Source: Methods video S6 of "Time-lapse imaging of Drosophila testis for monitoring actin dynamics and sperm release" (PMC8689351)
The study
A protocol for filming intact testes dissected from adult Drosophila males, kept in plain PBS on a poly-L-lysine-coated coverslip, to follow spermatid maturation, coiling and release for up to about 4-6 h.

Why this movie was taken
It is the protocol's example of filming spermatid release at the testis base. Genotype is SG18.1Gal4>UAS-GFP; protB-dsRed, with no drug treatment mentioned. Green is GFP, marking the head cyst cells, the somatic cells that hold the spermatid heads. Red is ProtamineB-dsRed, a DNA-binding protein marking the bundled heads (nuclei) of mature spermatids; tails are not labelled. The other, more diffuse red patches are not identified in the paper. Single panel; a white arrow marks one green cell with a red bundle at the start. The printed clock runs from 0 to 80 min; scale bar 50 µm. The frame interval and whether frames are single planes or projections are not stated for this movie.

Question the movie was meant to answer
How do the spermatid head bundles behave relative to the head cyst cells over time at the testis base?

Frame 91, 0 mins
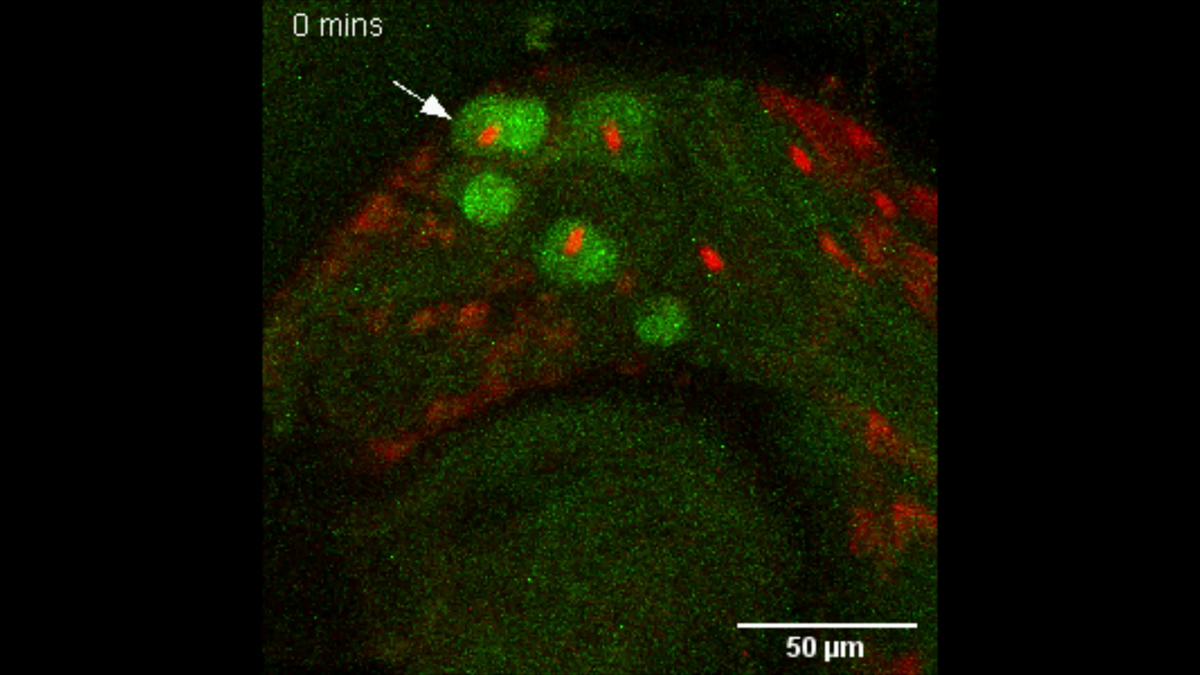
In the fly testis, each cyst of 64 sister spermatids matures inside two somatic cells: a head cyst cell that grips the heads and a tail cyst cell that wraps the long tails. In earlier work, actin-rich extensions of the head cyst cell held the nuclei in a tight bundle, and the cell attached to the terminal epithelium at the testis base (PMC2683793). Once the tails had coiled there, the whole cyst turned round, and the sperm were then pulled back out of the head cyst cell, tails leading, toward the duct (PMC6398457). This movie asks when and how bundles leave their head cyst cells.

At time zero, at least three cysts appear still loaded. In the arrowed cell and two others, a compact ProtamineB-dsRed bundle, about 8 µm long, lies within or against the GFP-filled cytoplasm. Its tight, rod-like packing suggests the heads are still clamped together. Two rounded GFP bodies show no bundle; they may have released already, or their heads may lie out of focus. The bright lobe beside the arrowed bundle could be part of that cell, even its nucleus, where GFP from this driver has been reported (PMC2683793), or a neighbour. Several bundles lack obvious GFP, perhaps because driver expression is weak there, so missing GFP alone does not prove release.

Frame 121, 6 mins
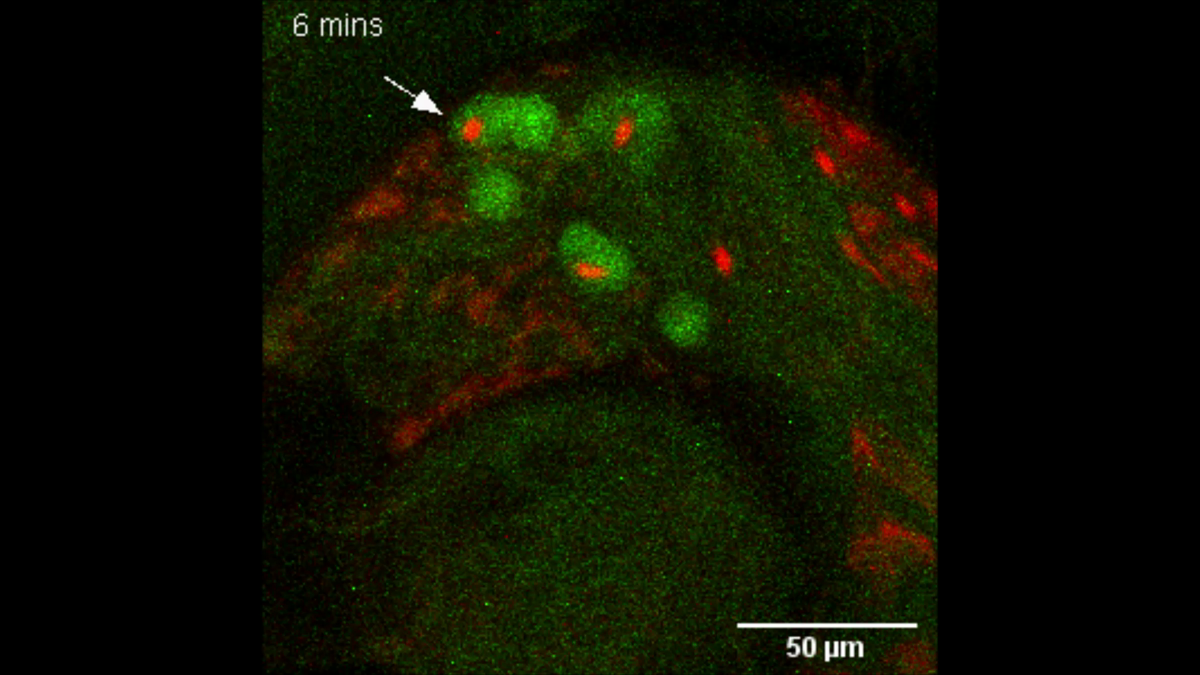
The head bundles pivot and shift inside their head cyst cells, but the sperm have not left. In the deeper of the three loaded cells, the one farther from the testis margin, the ProtamineB-dsRed bundle turns steadily through about 75° over six minutes and moves about 7 µm across the cell to its opposite edge, while the GFP-filled cytoplasm becomes more oval. The arrowed bundle moves a similar distance away from the bright lobe, to the outer edge of its cell, and its rounder outline probably means it is tipping out of plane. The bundle in the third loaded cell turns about 35°, in the same sense as the deeper one, while the arrowed bundle turns slightly the other way.

Each bundle stays compact, so the heads still move as one clamped unit. Movement of the whole testis cannot explain such different turns and internal shifts. In earlier work, cysts with coiled tails rotated in the terminal epithelium before release (PMC6398457), so these turns may be part of that rotation; the tails are unlabelled, and reshaping of the head cyst cell or pushing by neighbouring tissue could contribute. An edge position could precede release, but GFP still contacts all three bundles.

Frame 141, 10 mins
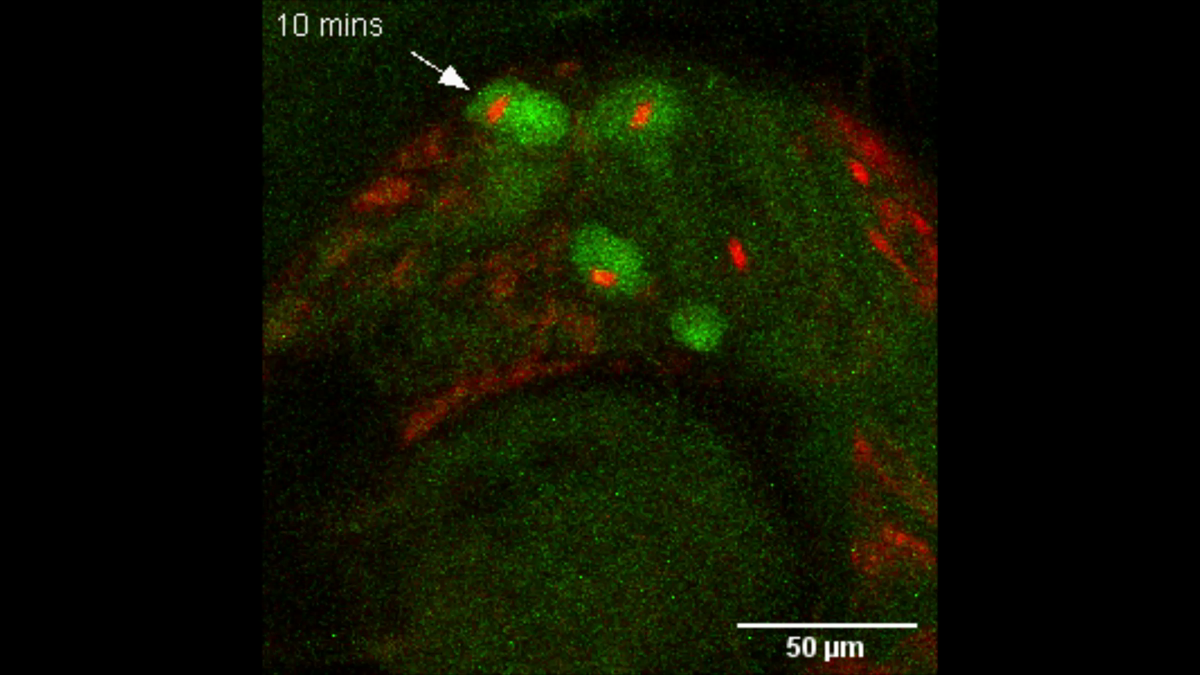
The three loaded head cyst cells still hold their sperm, and their bundles keep moving as intact units. The arrowed bundle regains its elongated profile, so its earlier rounding was probably a reversible tilt. It also moves a few micrometres inward, with GFP now on its outer side, so reaching the edge did not commit it to release. Its cell loses the notch beside the bright lobe, which favours a single reshaping cell, though overlap remains possible. In the deeper cell, the large in-plane turn has stopped, and the shortened bundle suggests it is tipping out of plane.

The bundle-free GFP body beneath the arrowed cell fades and spreads into a faint haze by 10 minutes, while the other empty body stays bright. That excludes general bleaching. The cell may be leaking GFP or leaving focus. The surrounding tissue shifts unevenly, perhaps through contraction of the muscular sheath, which makes a focus change plausible.

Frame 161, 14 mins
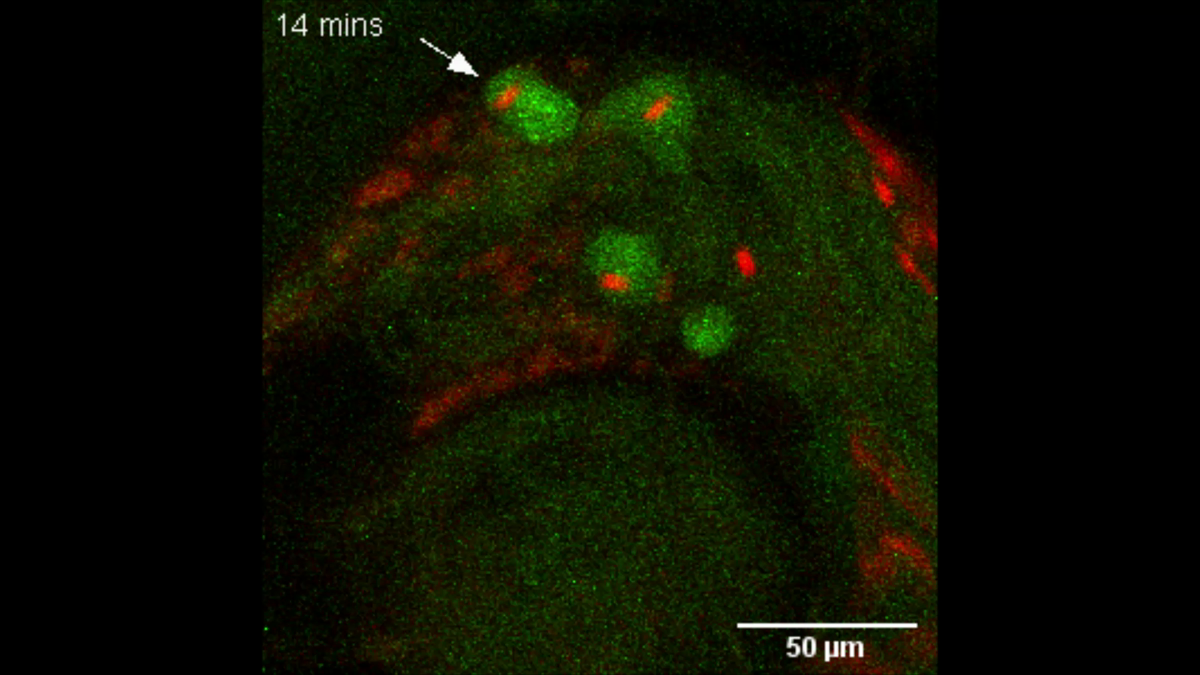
The head cyst cells still hold their sperm, and over these four minutes most of the movement comes from the testis carrying whole cysts along. The arrowed cell shifts about 4 µm, and its ProtamineB-dsRed bundle travels with it, turning by about 12° and staying near the same end. Cell and heads moving together suggests they remain mechanically coupled, unlike the earlier sliding within the cell. Head bundles along the far flank shift further, about 9 µm, so the tissue is deforming unevenly, probably through sheath contraction.

The neighbouring superficial bundle turns a further 16° or so, in the same sense as before, and looks slightly longer. In the deeper cell, the GFP-filled cytoplasm becomes rounder while its bundle stays short and parallel to its earlier axis at the same edge, so any tilt out of plane persists. No bundle loosens or loses contact with GFP. The empty haze beneath the arrowed cell keeps fading, which still fits either leakage or focus drift.

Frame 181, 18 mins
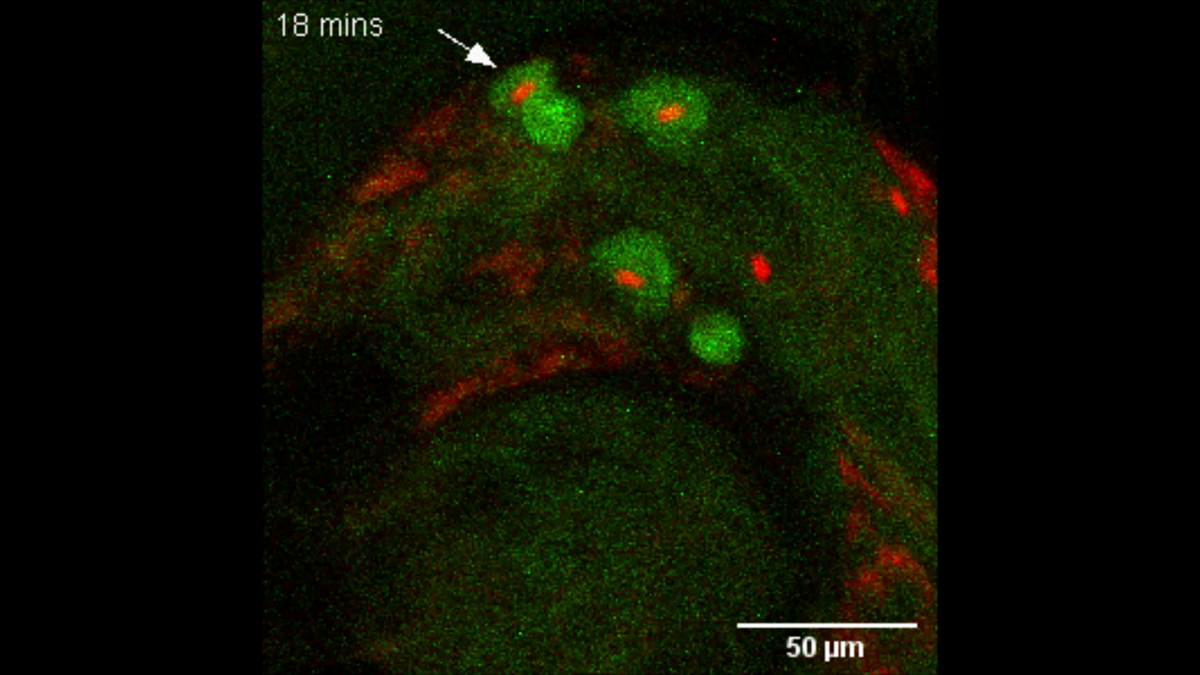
The head cyst cells still hold their sperm, but the cytoplasm around the heads is reshaping. At the arrowed site, the smooth oval pinches by 16 minutes into two rounded bodies, one containing the ProtamineB-dsRed bundle and the other brighter and empty. This weakens my earlier preference for a single reshaping cell: two touching cells that overlap or slide, or one deeply constricted cell, would both fit. The bundle stays rod-like and enclosed by GFP, so the pinch is not release.

The neighbouring superficial cell loses its inward extension and becomes oval. Its bundle turns another 24°, about 10° by 16 minutes and the rest by 18 minutes, always in the same sense, so it has now pivoted through roughly 85° since the start. Such persistence fits slow rotation of the cyst better than random jostling, although cell reshaping could contribute. In the deeper cell, GFP now curves around one side of a slightly turned bundle. Most bundles, including those without obvious GFP, also shift 4-5 µm toward the far flank and one there moves about 10 µm, which reflects uneven tissue movement, perhaps sheath contraction.

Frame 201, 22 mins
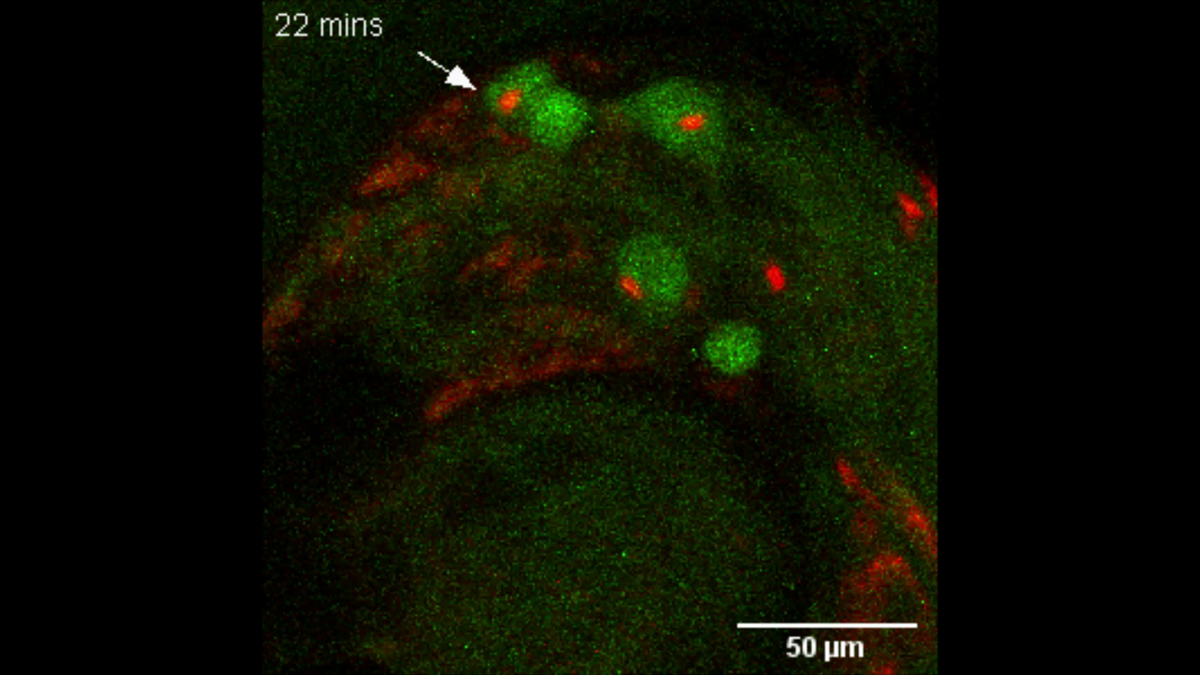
The head cyst cells still hold all three bundles, but the heads are moving outward within them. In the deeper cell, the GFP-filled cytoplasm rounds up and moves about 4-5 µm with the surrounding tissue, while its ProtamineB-dsRed bundle lags behind and ends up against the cell's edge. The bundle keeps its angle until 20 minutes, then turns roughly 30° by 22 minutes, in the same sense as its first large turn, so the heads still pivot as one clamped unit. Tension from the coiled tails could be holding back and twisting the bundle, though rounding of the cell may also displace it.

The superficial cell tapers toward the arrowed pair as its bundle shifts a few micrometres toward the opposite side. The arrowed bundle moves outward, against the general tissue drift, and shortens, probably by tilting again. The two GFP bodies at the arrowed site stay in broad contact, about 11-12 µm wide, so the pinch has not yet divided them; one cell or two remains unresolved. GFP still borders every one of these bundles, and earlier edge positions reversed, so this is not yet release.

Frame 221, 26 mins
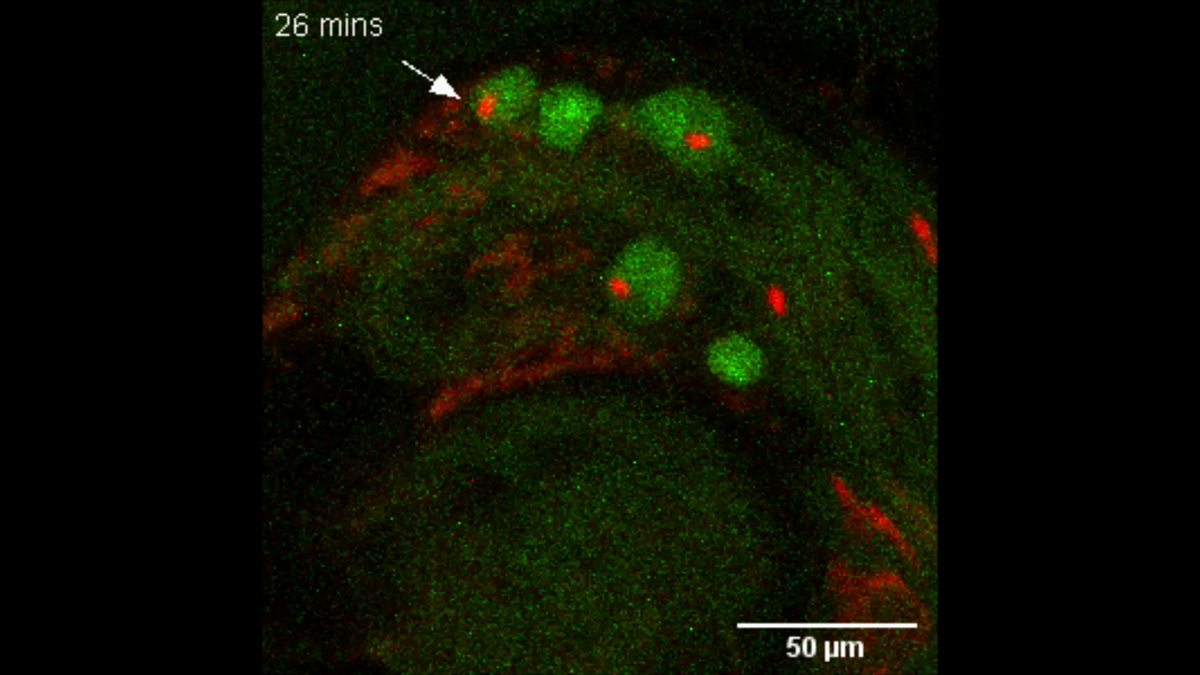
The head cyst cells still keep contact with their three bundles, but the arrowed pair now comes apart. By 24 minutes the contact between the two bodies narrows to about 7-8 µm, and by 26 minutes a dark gap divides the bundle-bearing cell from the brighter, empty body. This favours two neighbouring cells that had been touching, although a thin bridge could lie outside this focus. The heads stay as a compact bundle at their cell's outer edge, so it is not sperm release.

The split coincides with a tissue shift: between 24 and 26 minutes, bundles on the far flank and one without obvious GFP move about 5-7 µm, so uneven sheath contraction probably helped pull the cells apart.

In the deeper cell, the bundle shortens and now protrudes beyond the main GFP outline while still touching it. That could be the start of exit, or another reversible tilt. The superficial bundle slides toward its cell's inner edge, still clamped.

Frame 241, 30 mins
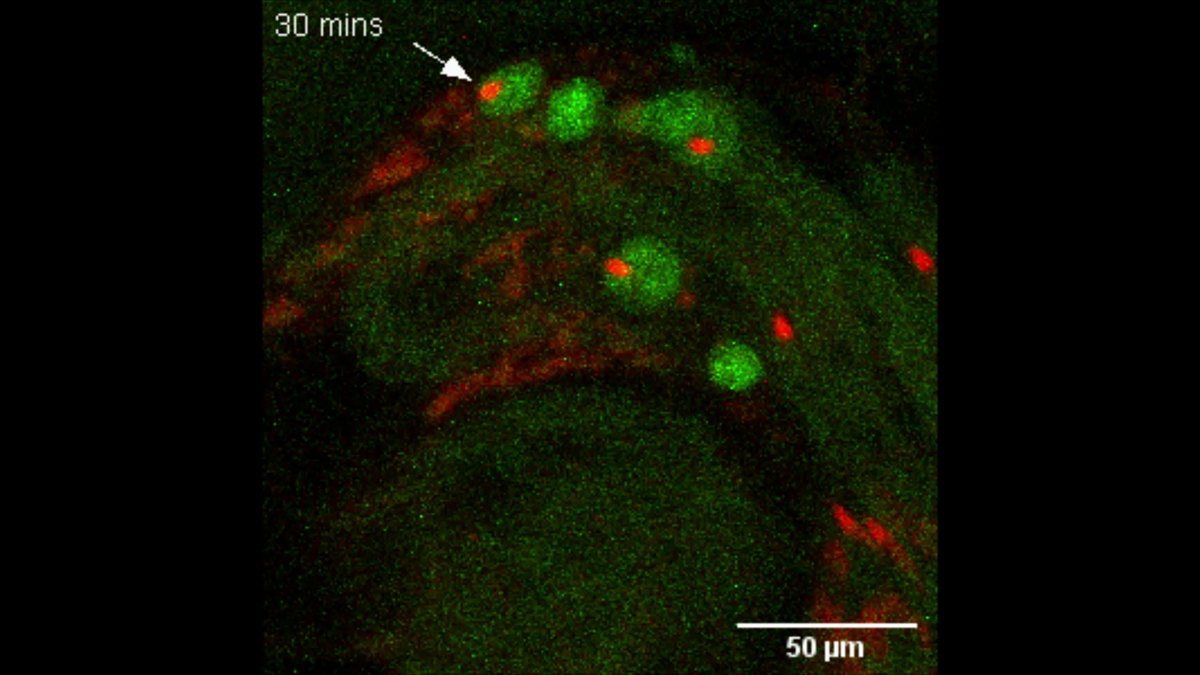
The head cyst cells still hold all three bundles. In the deeper cell, the ProtamineB-dsRed bundle slides about 5 µm along the cell's rim, mostly by 28 minutes, while the cell body moves under 2 µm and rounds up. The bundle lengthens again, so its shortening at 26 minutes was probably a tilt. Its inner end stays seated in the GFP-filled cytoplasm while its outer end still projects, which suggests the heads remain gripped under pull, perhaps from the coiled tails. The arrowed bundle also slides, about 4 µm, to the tip of its narrowing cell, turning about 35° on the way. The superficial bundle hardly moves within its cell.

Since the start, the superficial and deeper bundles have turned a net 110° and 90° in the same sense, while a nearby bundle without obvious GFP has turned only about 15°. That is more than tissue bending can explain and fits the cyst rotation that earlier work placed just before release (PMC6398457).

The gap beside the arrowed cell persists, which strengthens the two-cell reading. One bundle without obvious GFP moves about 8 µm along the flank while the nearby empty GFP body moves only about 2 µm. Uneven sheath contraction could explain this, but that bundle may also be moving independently of the empty cell.

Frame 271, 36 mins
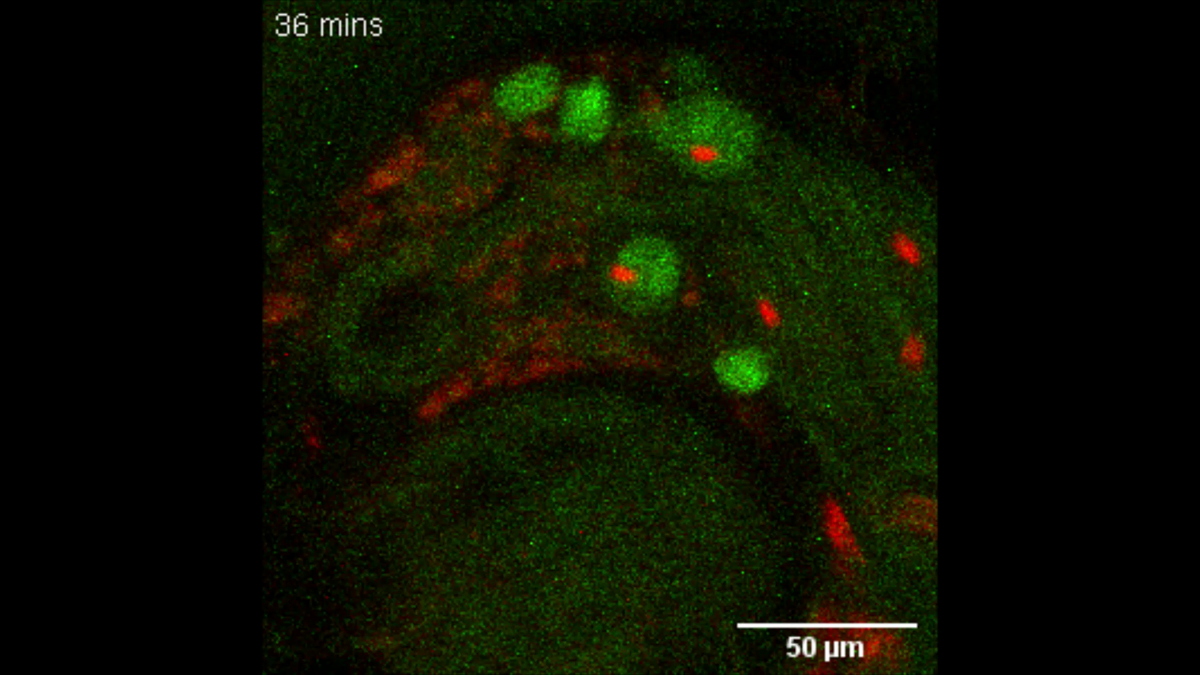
The arrowed head cyst cell appears to release its sperm heads, the first convincing exit here. Its ProtamineB-dsRed bundle is still seated at the cell's tip at 32 minutes. By 34 minutes it lies almost wholly beyond the GFP outline as a narrow, tapered streak with a faint trail pointing away from the cell, and by 36 minutes it has gone. The thinned shape suggests that the clamp has loosened and the heads are being drawn out lengthwise. Pull from the unlabelled tails is the likely cause: in earlier time-lapse of control testes, heads were pulled back out of the head cyst cell with the tails leading toward the duct (PMC6398457). The cell left behind stays bright and becomes a smooth oval, so the heads seem to slip out without rupturing it. A move out of focus could hide the bundle at 36 minutes, but not its exit from the GFP outline while both were visible.

The emptied cell resembles its bright neighbour, supporting earlier release there. The deeper and superficial cells still hold compact bundles, so release is not synchronized between cysts. The bundle near the flank's empty cell shifts about 6 µm while that cell moves about 2 µm differently, favouring independent movement.

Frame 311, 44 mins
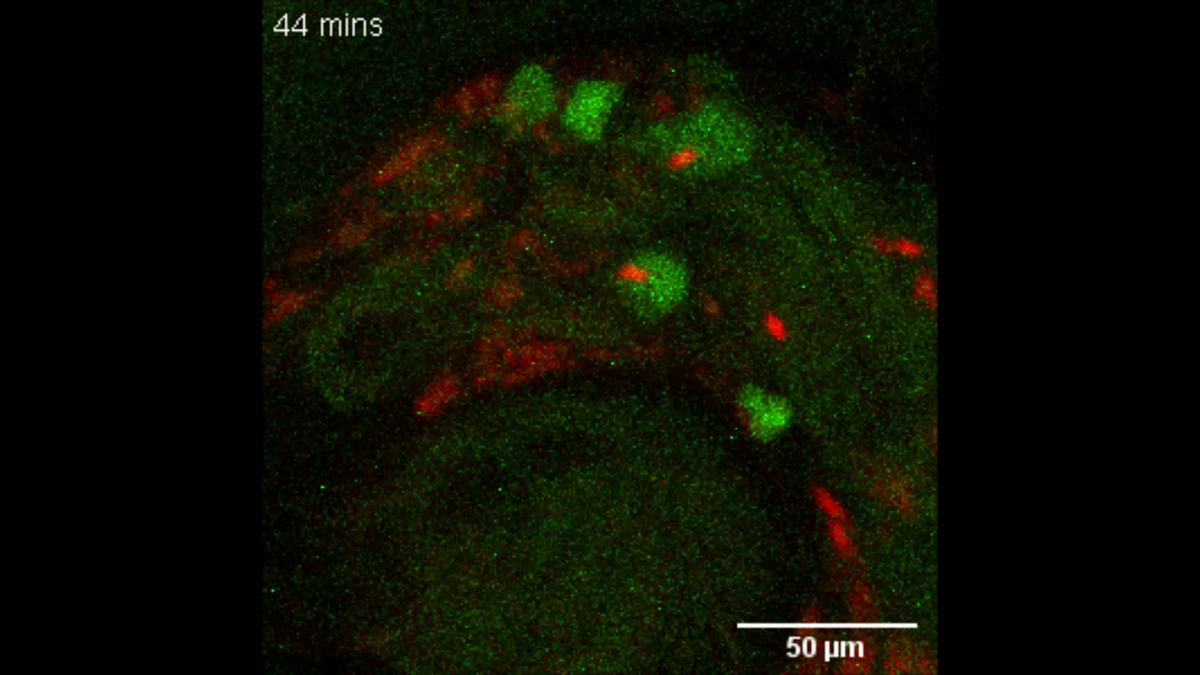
The arrowed head cyst cell remains without a bundle through all eight minutes, which strengthens the case for release over a brief tilt out of focus. The emptied cell keeps its outline but dims from 42 minutes, while its already empty neighbour stays bright; it may be losing GFP or drifting out of focus.

The deeper and superficial cells still grip their sperm. The deeper bundle shifts roughly 5 µm along its cell's rim, mostly after 42 minutes, inner end still seated in GFP. The superficial bundle slides about 6 µm along its cell's inner edge, starting by 38 minutes, and ends turned by 30-40°, mostly after 40 minutes. It is still compact, so the heads remain clamped under probable tail or tissue forces.

The flank's empty cell moves about 13 µm, mostly after 42 minutes, and becomes angular and notched, while the nearby bundle moves only 4-5 µm. This strengthens independent movement. Along the far flank, a streak divides into two end-to-end pieces by 44 minutes. Two separate parallel bundles lay there at 32 minutes before merging into one outline, so these are probably two neighbouring cysts sliding past each other rather than one bundle loosening.

